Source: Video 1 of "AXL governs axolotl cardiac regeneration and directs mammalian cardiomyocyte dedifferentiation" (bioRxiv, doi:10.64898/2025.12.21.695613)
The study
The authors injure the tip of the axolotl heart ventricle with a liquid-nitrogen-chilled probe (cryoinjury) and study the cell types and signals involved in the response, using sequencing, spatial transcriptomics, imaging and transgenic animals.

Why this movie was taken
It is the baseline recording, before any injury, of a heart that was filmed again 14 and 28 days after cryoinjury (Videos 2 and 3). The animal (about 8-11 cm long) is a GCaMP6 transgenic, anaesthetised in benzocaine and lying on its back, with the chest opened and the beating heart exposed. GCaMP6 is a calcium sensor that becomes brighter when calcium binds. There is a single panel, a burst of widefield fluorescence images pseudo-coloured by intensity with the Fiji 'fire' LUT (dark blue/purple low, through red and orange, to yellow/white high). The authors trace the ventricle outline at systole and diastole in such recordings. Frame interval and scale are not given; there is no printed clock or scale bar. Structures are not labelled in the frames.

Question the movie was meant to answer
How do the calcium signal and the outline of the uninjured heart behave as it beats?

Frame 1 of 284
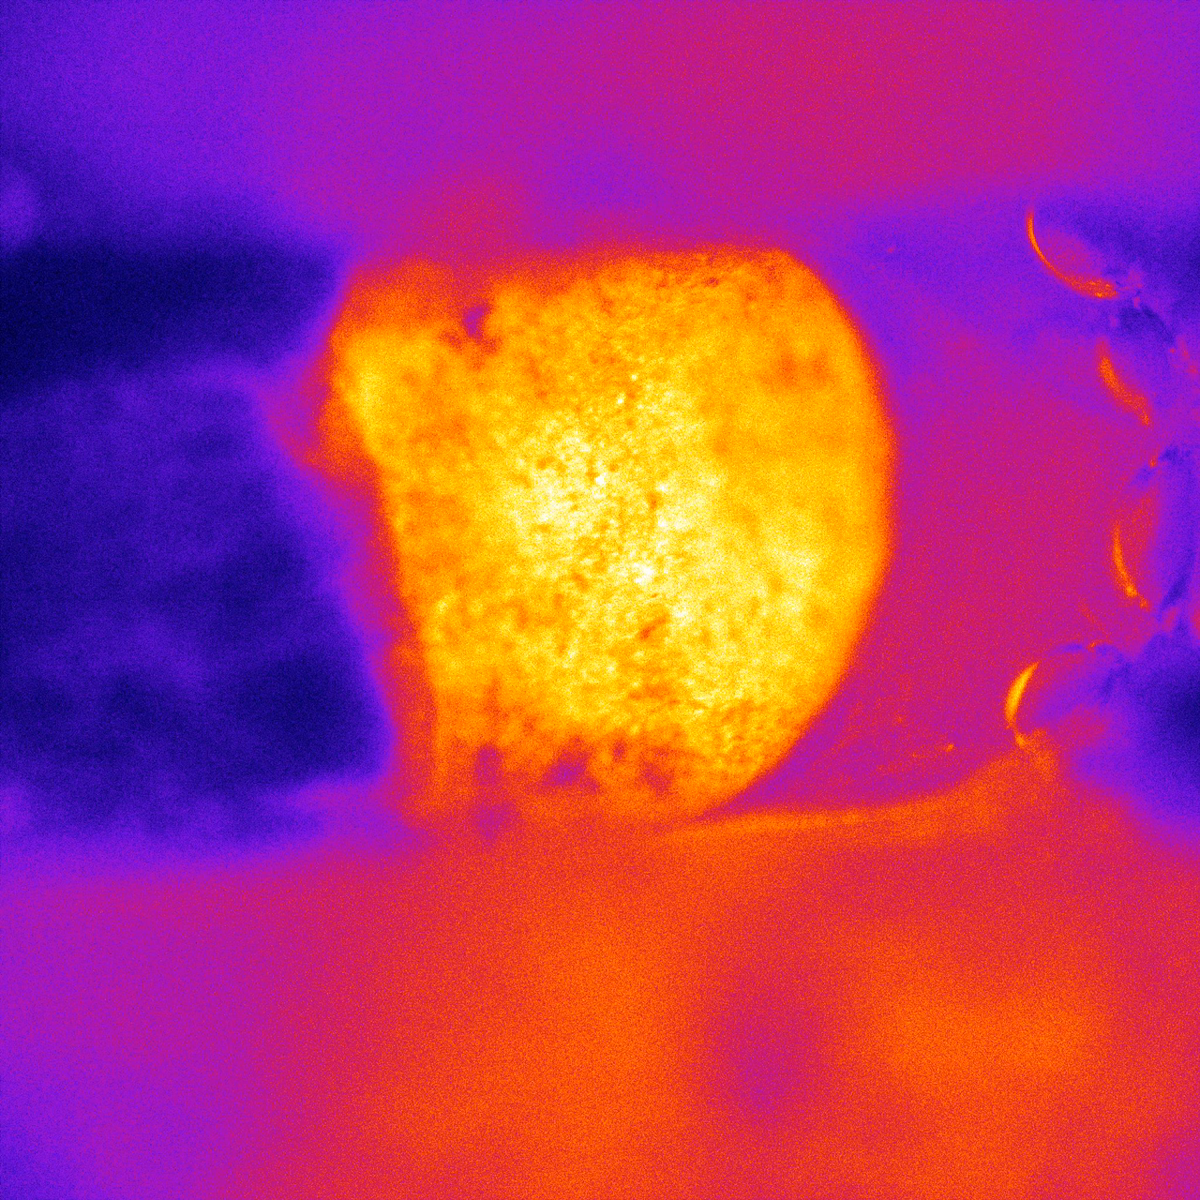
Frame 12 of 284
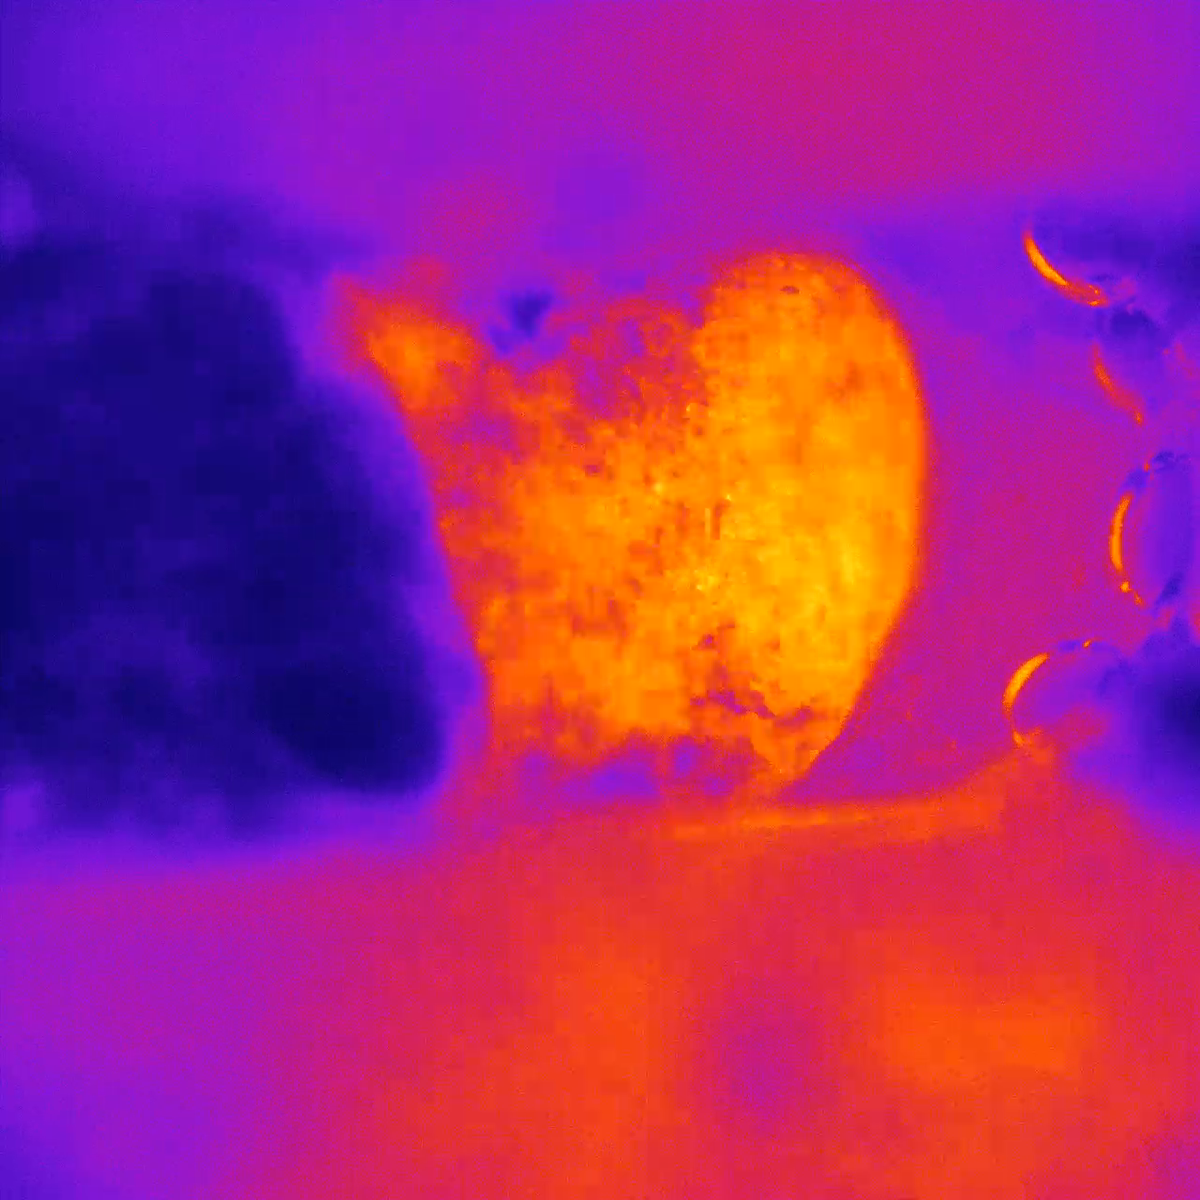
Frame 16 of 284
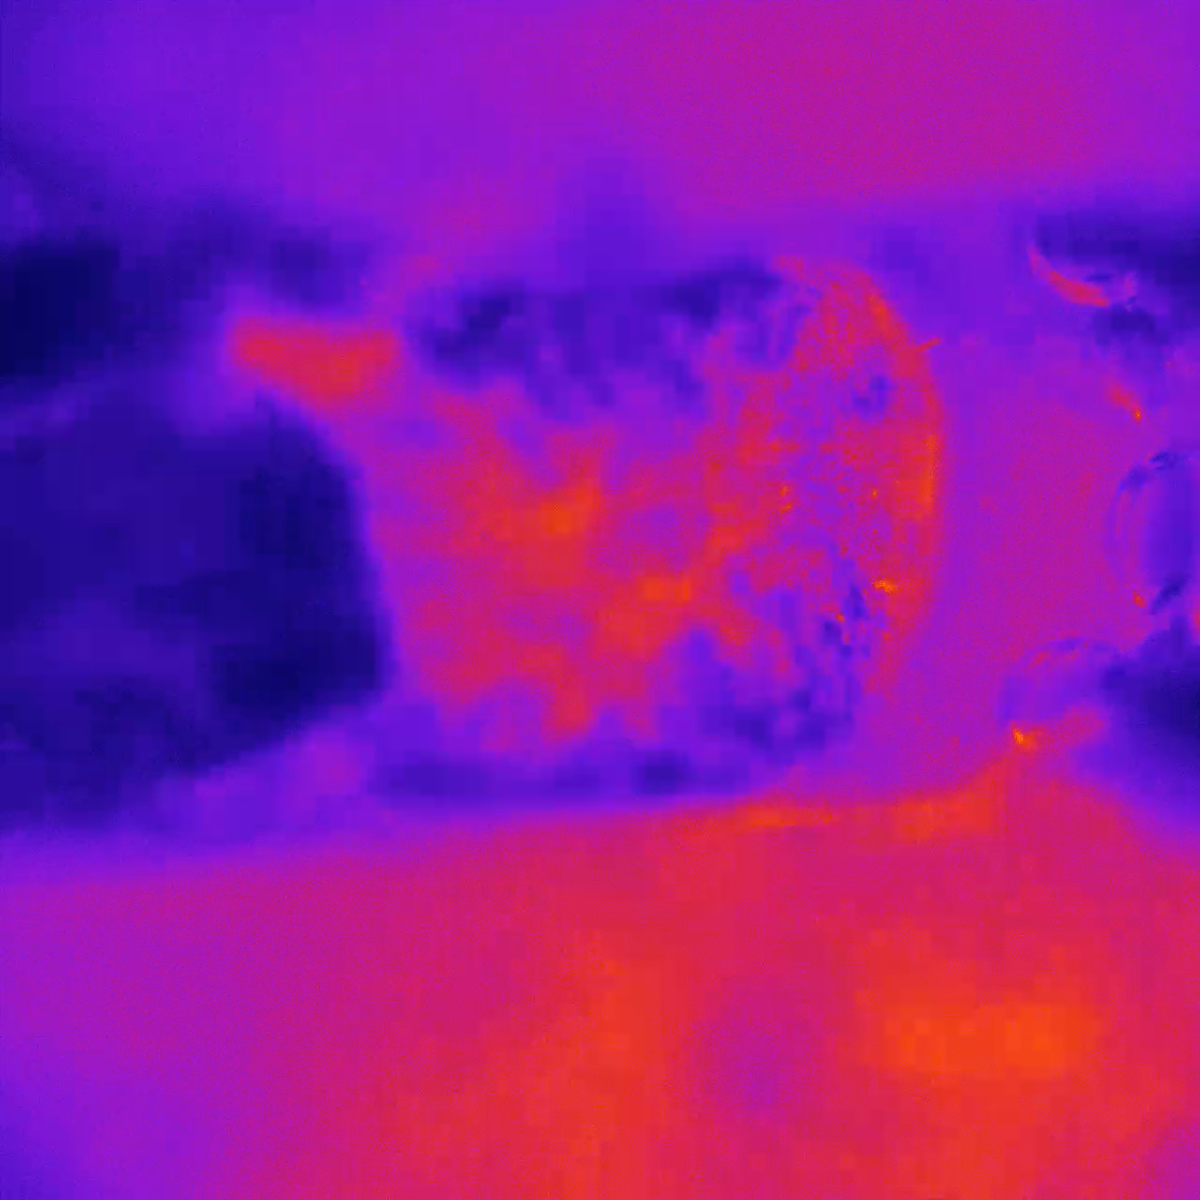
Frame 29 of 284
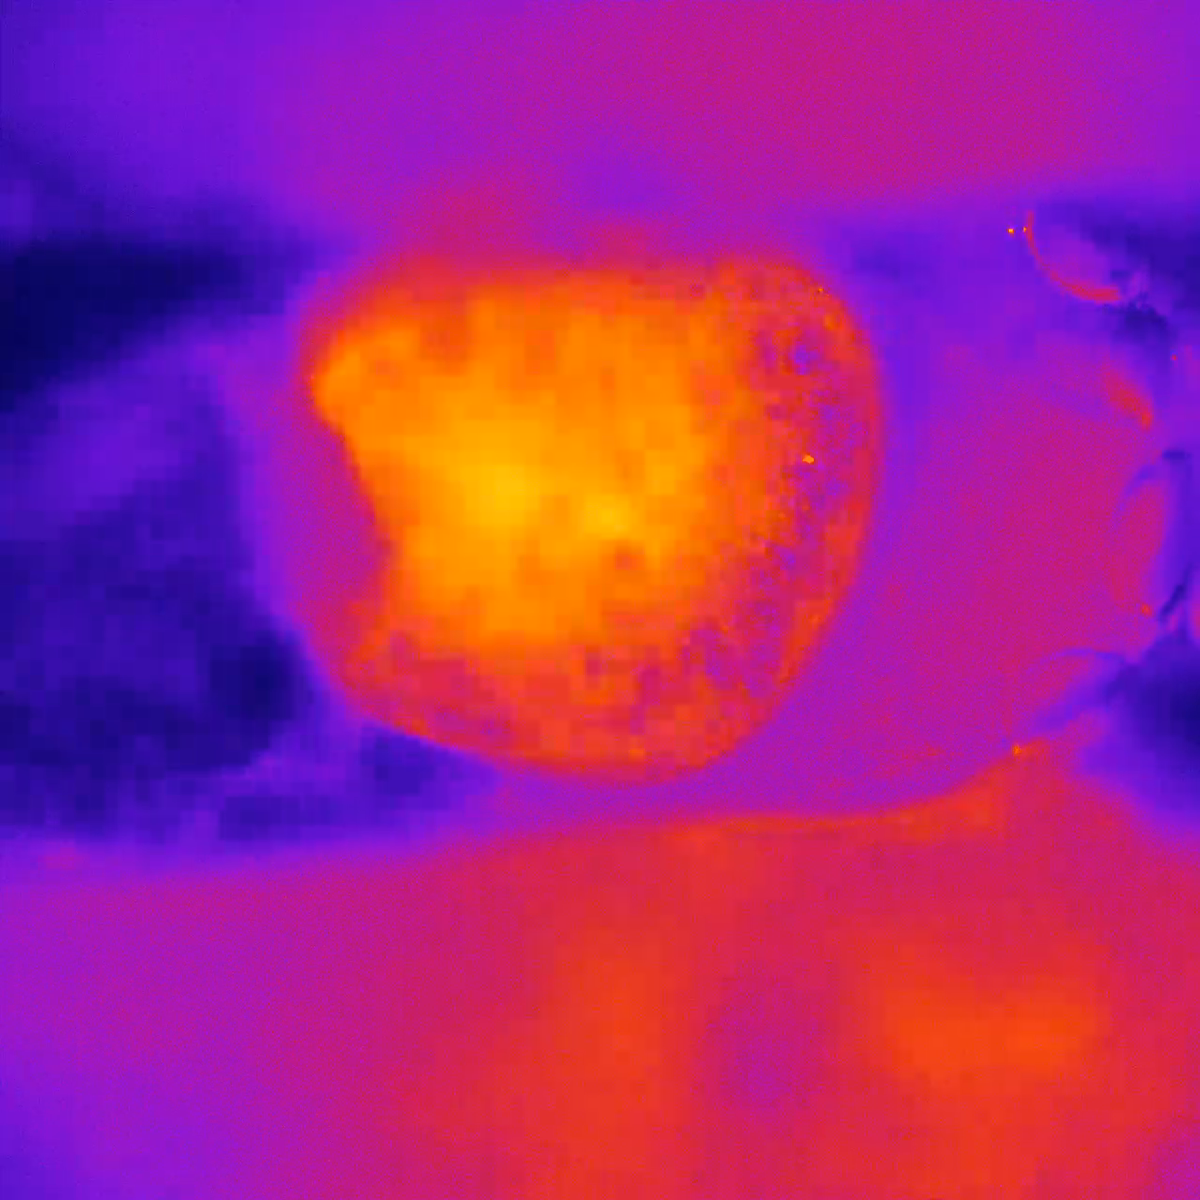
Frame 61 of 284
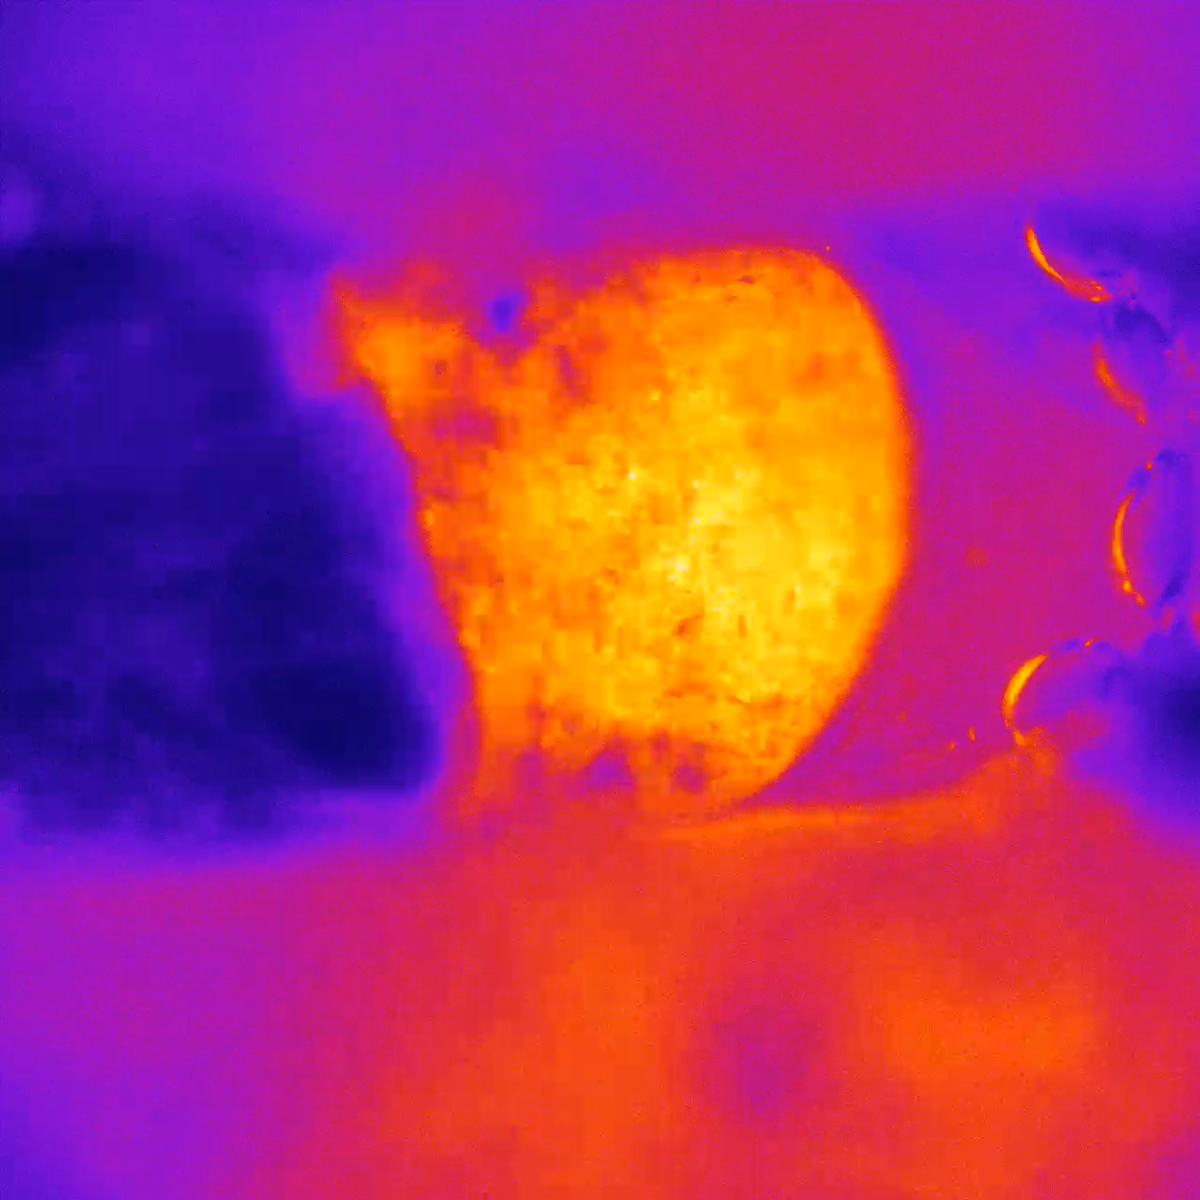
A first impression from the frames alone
Dimming starts from one small fixed focus on every beat, well before the ventricle lengthens. Seen: a small dark notch sits beside the outflow strip while most of the wall is still bright (frames 49, 57, 106, 162, 211, 267). On each beat it grows into a grainy dark patch (12, 65, 113, 170, 227, 281) and later joins the general dark flank (69, 122, 176, 229). The presumed atrium is still enlarging when it appears, so fresh atrial inflow is an unlikely cause. Inference: myocytes around one trabecular recess may clear calcium early, or residual blood may pool in a fixed recess that opens first. A surface pit or small vessel tilted into view is also possible. The notes describe an early-dimming flank but not a point origin present near peak signal.

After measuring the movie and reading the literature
Dark spots open repeatedly across the relaxing axolotl ventricle
On every beat the glowing ventricle of one axolotl begins to dim at several small spots that recur in the same places, not at one; in the same heart 28 days after injury, one dark patch partly brightens again before the main dimming (8 of 8 beats), which is not what simple calcium loss predicts and may reflect blood moving in gaps of the spongy wall.

The cause of the dark spots cannot be settled here: there is no calcium-insensitive channel, no saline-filled heart and no section of the same site. What follows separates what is seen from what is inferred, in three films of one heart.

The first reader saw a small dark notch beside the presumed outflow strip of an uninjured, beating axolotl ventricle and read it as the single origin of dimming, well before the ventricle lengthens. The notch is real. It opens at the same tissue position on four of four fully recorded beats, deepens, and travels with the wall. But it is neither alone nor first. Three comparable spots on the opposite flank are as dark or darker at the same moment on four of four beats. Nor does it long precede shape change: over the same frames the bright outline lengthens by about 10% and gains about 13% in area on four of four beats. It does precede the later, larger diastolic expansion.

Both later films of this heart also dim in granular patches at recurring sites, though elsewhere on the wall and without an identifiable single notch. At day 28, a patch beside the injury zone falls from about 230 to about 110 display levels, then brightens on eight of eight beats before the final decline. I tested whether this came from choosing dark pixels. Choosing them from the other beats and following the tissue by optical flow, the darkest quarter still rises 27-30 levels and the whole patch 17-20, while three other regions do not rebound. This is one film of three: in the uninjured film the notch does not rebound and one spot does so only weakly, and the day-14 film shows almost none.

A fading calcium signal would not reverse like this. I favour blood entering, and at day 28 partly leaving, gaps between trabeculae that open at different times; sections in Fig. S1a show such gaps near the surface. This is inference. Fine contrast in the patch also falls, a bright injury crescent lies beside it, and darkness alone does not mark blood. For the notch, early calcium removal or a tilting pit remain possible.

The paper uses these films for injury area and outline-based ejection fraction and shows only peak stills. The nearest paper opened reports incomplete mixing of dye in the axolotl ventricle. Ten searches found no report of the spots or the rebound, but older physiology may lie outside this collection. A red reference reporter or saline perfusion would decide.

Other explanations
(1) Early local calcium removal in myocytes: about 20% as main cause of the spots. For: flanks fall through a fixed level before the centre (median 63-64 v 70), and the notch falls without rebound. Against: the flanks also rise late (82-84 v 81), so low signal against a fixed level may explain it; it does not explain the Movie 3 rebound.
(2) Surface pits, vessels or pigment revealed by tilt, sliding or focus change: about 20%. For: the notch travels about 30 px with the tissue; two central pits are dark at peak; patch sharpness changes. Against: the notch deepens from above 130 to about 43 and merges with a growing patch; defocus alone should not raise the mean of the whole patch by 17-20.
(3) Compression, saturation or LUT effects: about 5%. Codec blocks at frames 45-50 blur onset by a frame or two and the white plateau hides early central change, but sites recur on all measured beats.
Fresh inflow driven by atrial contraction is unlikely at onset, since the presumed atrium is still enlarging; passive inflow or redistribution of residual blood is not excluded.

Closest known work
Nearest: PMC9705478 (passages opened): in the highly trabeculated axolotl ventricle, injected Evans Blue seen in the exposed heart does not mix completely. Same: uneven distribution of blood made visible in this ventricle. Left as new: recurring dark spots in early re-expansion in a calcium recording (4 of 4 beats) and a local mid-decay rebrightening (8 of 8 beats, one movie). Its video could not be viewed.
PMC3439475 (passages opened): base-to-apex activation of trabeculated ectotherm ventricles by voltage mapping. Differs: activation in excised hearts, not relaxation.
PMC11118826 (passages opened): single-band signals in beating zebrafish hearts are prone to motion artefact and ratioing cancels most. Differs: larval fish, no blood patches.
PMC13370694 (not opened; abstract opening only): ratiometry plus motion tracking in contracting hearts.

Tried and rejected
Single-focus model: rejected, lower-flank pits as early or earlier. Onset long before lengthening: rejected, outline grows in the same frames. Rebound as a property of all spots: rejected, absent in notch and spot B, weak in A, 1-4 levels in Movie 2. Rebound as selection of darkest pixels: rejected, survives selection from other beats and is absent in three control regions. Illumination change: rejected as sufficient, static box varies by about 4 levels over frames 19-23. Dark level as proof of blood: rejected, levels overlap. Threshold-crossing map as a recovery map: not relied on, because the tissue moves.

